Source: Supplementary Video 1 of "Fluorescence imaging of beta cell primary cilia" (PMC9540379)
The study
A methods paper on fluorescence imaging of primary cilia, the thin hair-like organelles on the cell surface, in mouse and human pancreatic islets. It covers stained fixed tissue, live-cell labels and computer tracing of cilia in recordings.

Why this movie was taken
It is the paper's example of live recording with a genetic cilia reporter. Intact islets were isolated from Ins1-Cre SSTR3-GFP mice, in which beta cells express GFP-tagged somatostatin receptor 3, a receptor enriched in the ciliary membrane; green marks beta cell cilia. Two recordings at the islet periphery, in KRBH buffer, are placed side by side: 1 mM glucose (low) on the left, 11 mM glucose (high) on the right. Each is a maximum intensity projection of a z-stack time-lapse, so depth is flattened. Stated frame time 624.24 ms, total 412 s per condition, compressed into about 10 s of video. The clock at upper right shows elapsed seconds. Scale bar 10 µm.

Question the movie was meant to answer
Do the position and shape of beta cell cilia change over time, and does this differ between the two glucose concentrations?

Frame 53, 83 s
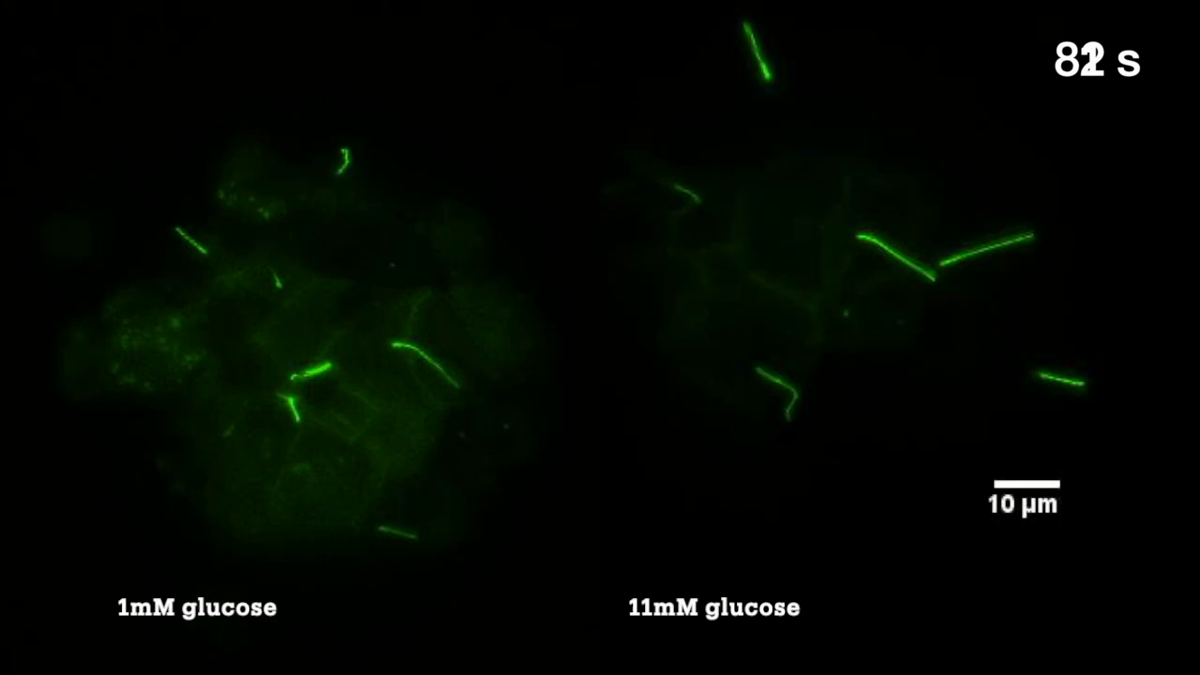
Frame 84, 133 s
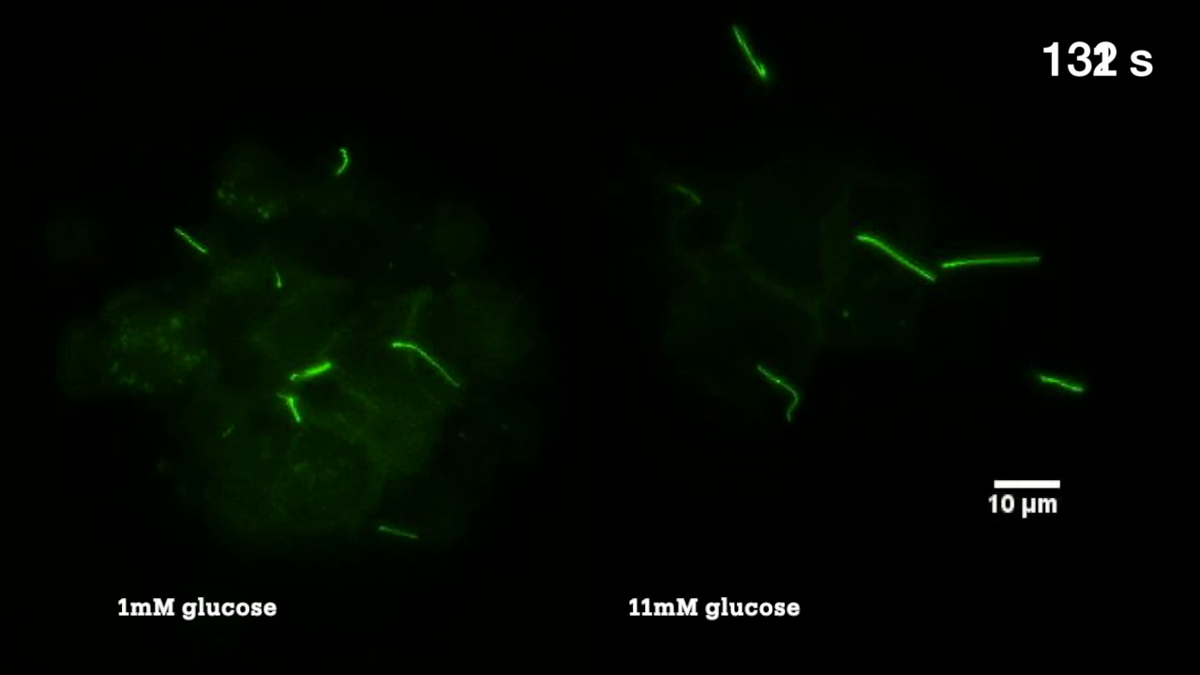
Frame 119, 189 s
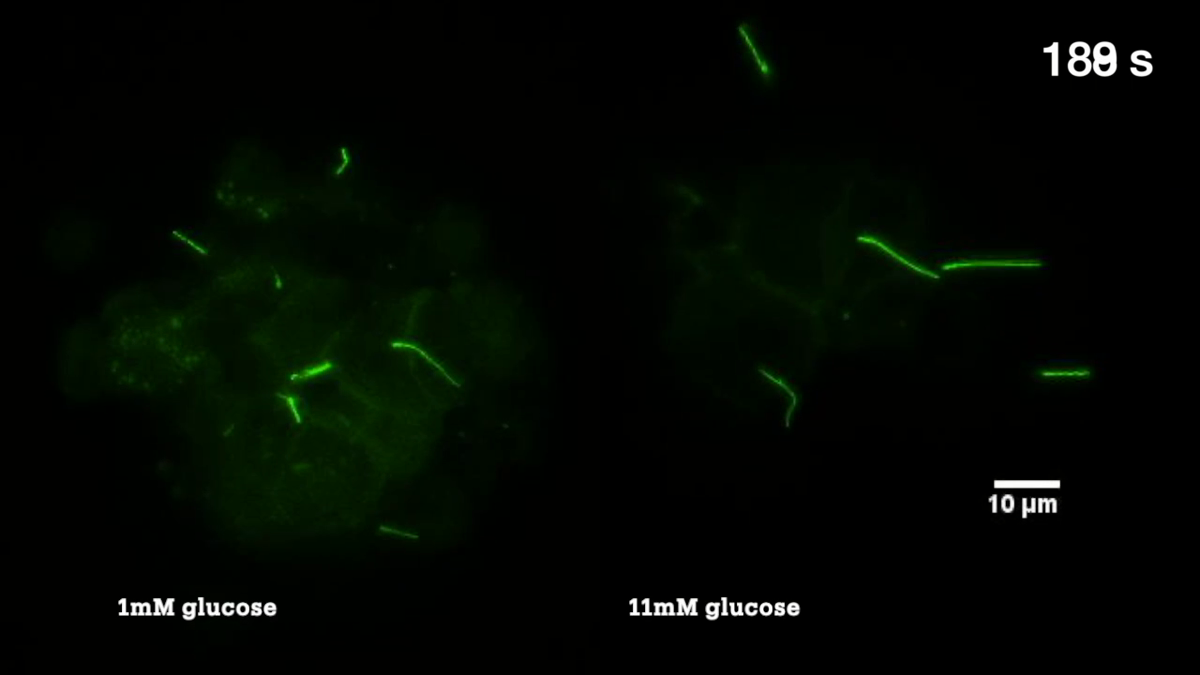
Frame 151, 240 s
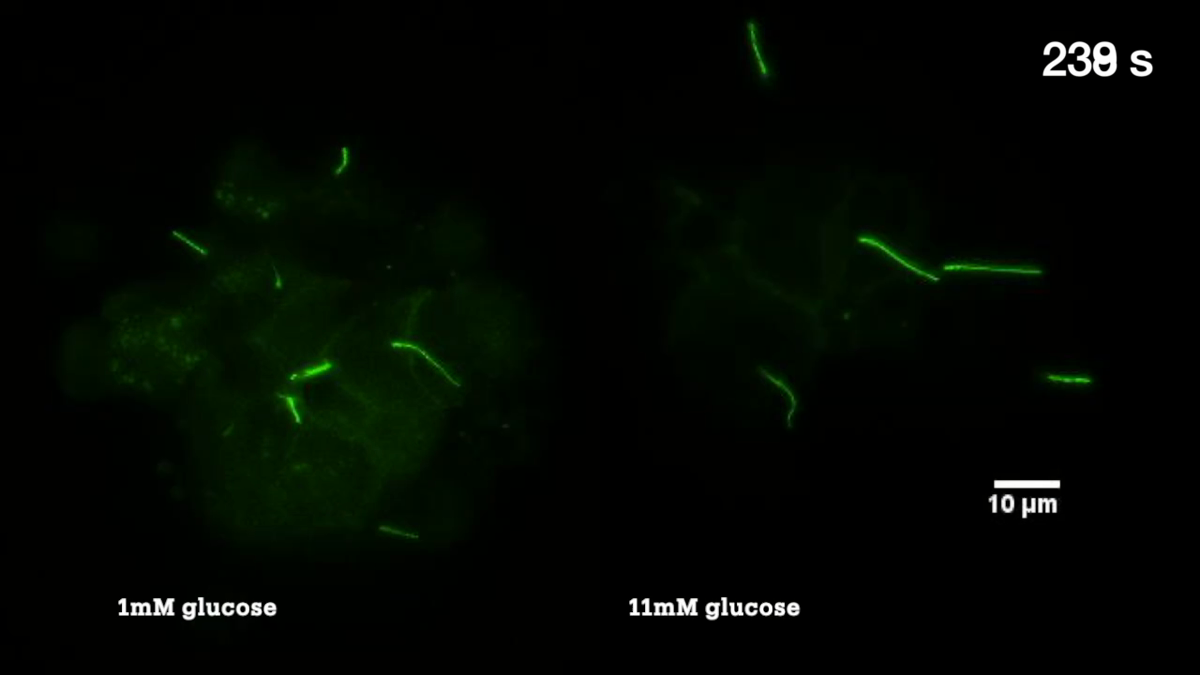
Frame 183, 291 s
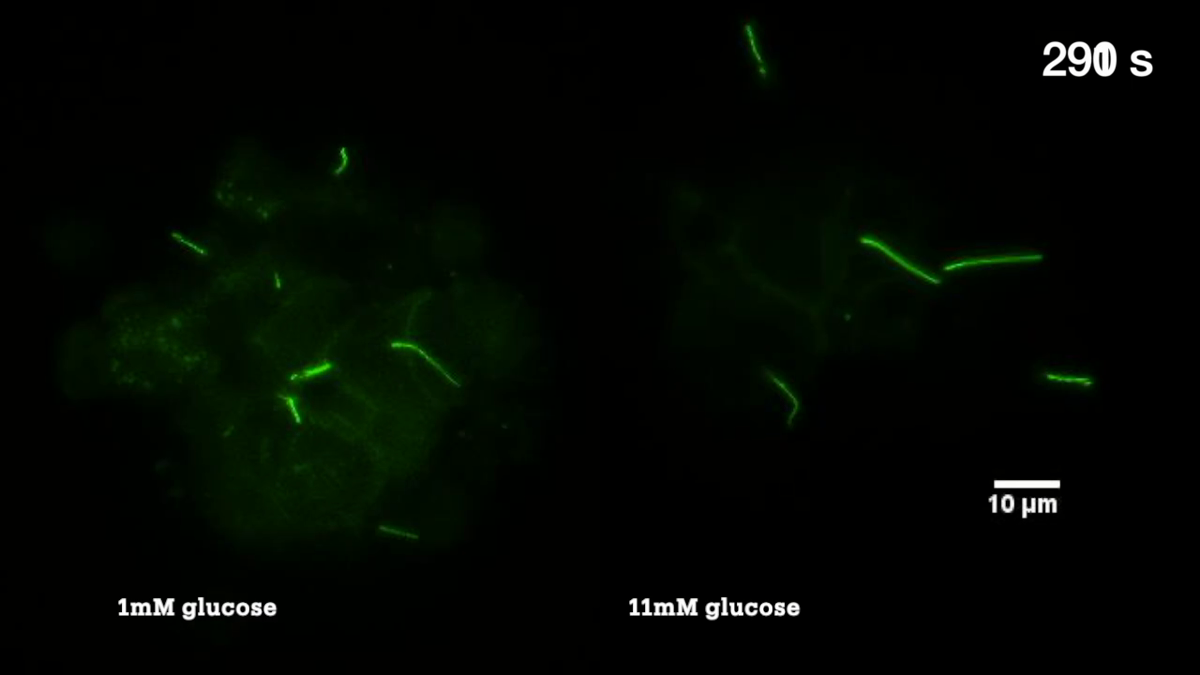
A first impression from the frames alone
Large, long-held deflections look too big and too slow for thermal bending of the shaft alone. Seen: the roughly 14 µm cilium sweeps its tip about 4 µm between 117 and 133 s, continues down to 152 s, stays low for more than a minute, and later rises and holds again. Established: primary cilia have a flexural rigidity of order 10^-23 N m². Inference: a clamped passive shaft of this length should then fluctuate by only a few tenths of a µm at the tip and relax in about a second or less. Holding new angles over several z-stacks, each about 7 s, therefore suggests that the base re-orients, as through the actin cortex or basal body anchorage, or that a sustained external load acts. A very soft base with slow relaxation is the passive alternative.

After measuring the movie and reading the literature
A cilium that swings slowly from its base
One long beta-cell cilium swings almost like a stiff rod and drifts between directions over minutes, which bending of the shaft by heat alone cannot explain, but the movie cannot say whether a motor, a draggy anchor or a steady push is responsible.

The tests of cause (beads, actin or dynein inhibition, ATP depletion, fast single-plane imaging) cannot be run on this file, and the evidence is one cilium in one islet.

A primary cilium can change direction because its shaft bends, because fluid pushes it, or because the cell re-aims its anchor. The first reader argued that the long cilium moves too far and too slowly for thermal bending of the shaft.

The movement is real. The video holds 60 volumes about 6.87 s apart. The tip descends 3.1 um from 117 to 130 s and 5.35 um by 151 s, wanders low until about 240 s, then rises and becomes quiet. Projected length stays at 14.8 um while the proximal part turns 41 degrees and the distal part follows (r = 0.96): nearly a rigid rod. Islet drift does not match the sweep.

A clamped shaft should fluctuate by 0.4-0.7 um and relax within a second. A passive hinge in water with the observed spread should give a correlation between successive volumes near 0.46; observed is 0.94, never reached in 20,000 simulations. The other cilia of this islet agree in part: 3 of 4 in all exceed the water-hinge expectation after detrending, the top one does not.

Several results limit the reading. The last 22 volumes look like a passive hinge in water. The steps are about ten times smaller in mean square than those of a free rod, so slow does not mean driven. A passive hinge with eight times the drag is not rejected. Flow shared with the short rod should have been found if at least half as strong, but weaker or local loads escape. Seen: a slow, near-rigid swing. Untested: cause.

The source paper already plots this trajectory in Figure 8D and Data Sheet 1, without discussing holding or thermal limits. It speaks of irregular 20-30 s waves; here 0.6% of angular power lies there, and a 2-degree rhythm would have been detected. One cilium cannot overturn a population statement, and low- and high-glucose ranges overlap.

The mechanism is anticipated: a review proposes actomyosin coupling through the basal body for beta cell cilia, a structural study points to Brownian motion with basal actin, and trapped cilia required basal-body fluctuations. The two most relevant primary papers could not be opened. What remains new is the measurement for one cilium.

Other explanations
1. Thermal bending of a clamped shaft: rejected on amplitude and persistence. 0.03.

2. Passive soft hinge in water: rejected for the whole trace and both halves, not for the last 22 volumes. 0.05.

3. Passive hinge with at least about 6-8 times extra drag (viscoelastic anchor, wall or sticky matrix): not rejected. 0.35; overlaps with the best explanation when the drag sits in the anchor.

4. Flow or steady load: steps of the short rod and top cilium do not follow (r = 0.13 and -0.08, p = 0.22 and 0.49). Power check: a shared step half as large would be found in 80% of trials with the rod but only 25% with the top cilium; a quarter as large, 33% and 9%. For: the rod also tilted down at 103-124 s, near the sweep, though it rose by 185 s while the long cilium stayed low. Strong flow across the rod unlikely; local or steady load open. 0.15.

5. Islet drift or rotation of the owner cell: body translation does not match, but base y and angle co-vary at 3-volume lag (r = 0.53, no circular shift as large). A true pivot about 0.5 um behind the visible base could produce this. 0.1.

6. Dynein-type beating: 0.6% of angular power lies at 20-30 s, 91% above 80 s. A 25 s rhythm of 2 deg amplitude would be detected in 95% of trials, 1 deg in none. Sampling at 6.87 s would alias anything faster than about 14 s. 0.08.

7. Projection or codec artefact: length constant, and the paper's tracing shows the same fan. Under 0.02.

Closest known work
Nearest opened: PMC10955035, a review proposing that ATP-dependent actomyosin force coupled through the basal body could move beta cell cilia, needing validation. Same idea; no data on this motion in the passages read.

PMC11502866 (opened): no motility components found in beta cell cilia; notes that primary cilia move by Brownian motion with actin round the basal body, citing Battle 2015. Same mechanism suggested; no live tracking in the passages read.

PMC7105448 (opened): optically trapped cilium tips; basal-body fluctuations were required to fit the data. Same inference; different preparation and method.

PMC8552149 (opened): review; basal anchorage as nonlinear rotational spring, EI 1-5e-23 N m2.

PMC9751591 (opened): islet cilia review that treats the motion as dynein-linked; differs in mechanism.

PMC3555858 (abstract only): cilia under flow show rigid-body rotation and hinging.

PMC4321243 (Battle 2015) and PMC9506710 (Cho 2022) could not be opened and may hold the closest match.

What is left as new: numbers for one beta cell cilium (near-rigid swing, 79 s memory, at least about 6-8 times water drag if passive).

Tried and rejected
- Bright-spot drift tracking failed (peak jumped); replaced by phase correlation of the islet body.
- First trace was clipped by its window; redone with a following tracer.
- Transverse width as a test of sub-volume motion: distal FWHM 0.92 um against 0.85 proximal, weak doubling in some volumes. Depth coverage per slice unknown, so not used.
- Glucose comparison: low-glucose angle ranges 10-29 deg overlap the high-glucose 22-41 deg, so no glucose effect is claimed. Cilia differ in length and place, one box merged two cilia, and the left panel appears to change about every 6 frames (about 10 s, inference), so it was oversampled and its lag-1 values (0.43-0.64) are not usable.
- Persistence in the top cilium of the same islet fell to 0.17 after detrending (p = 0.053): it does not repeat there.
- Shared-flow search found nothing; power good only for large shared steps with the rod.
- 20-30 s rhythm search found none; blind to 1 deg amplitude.

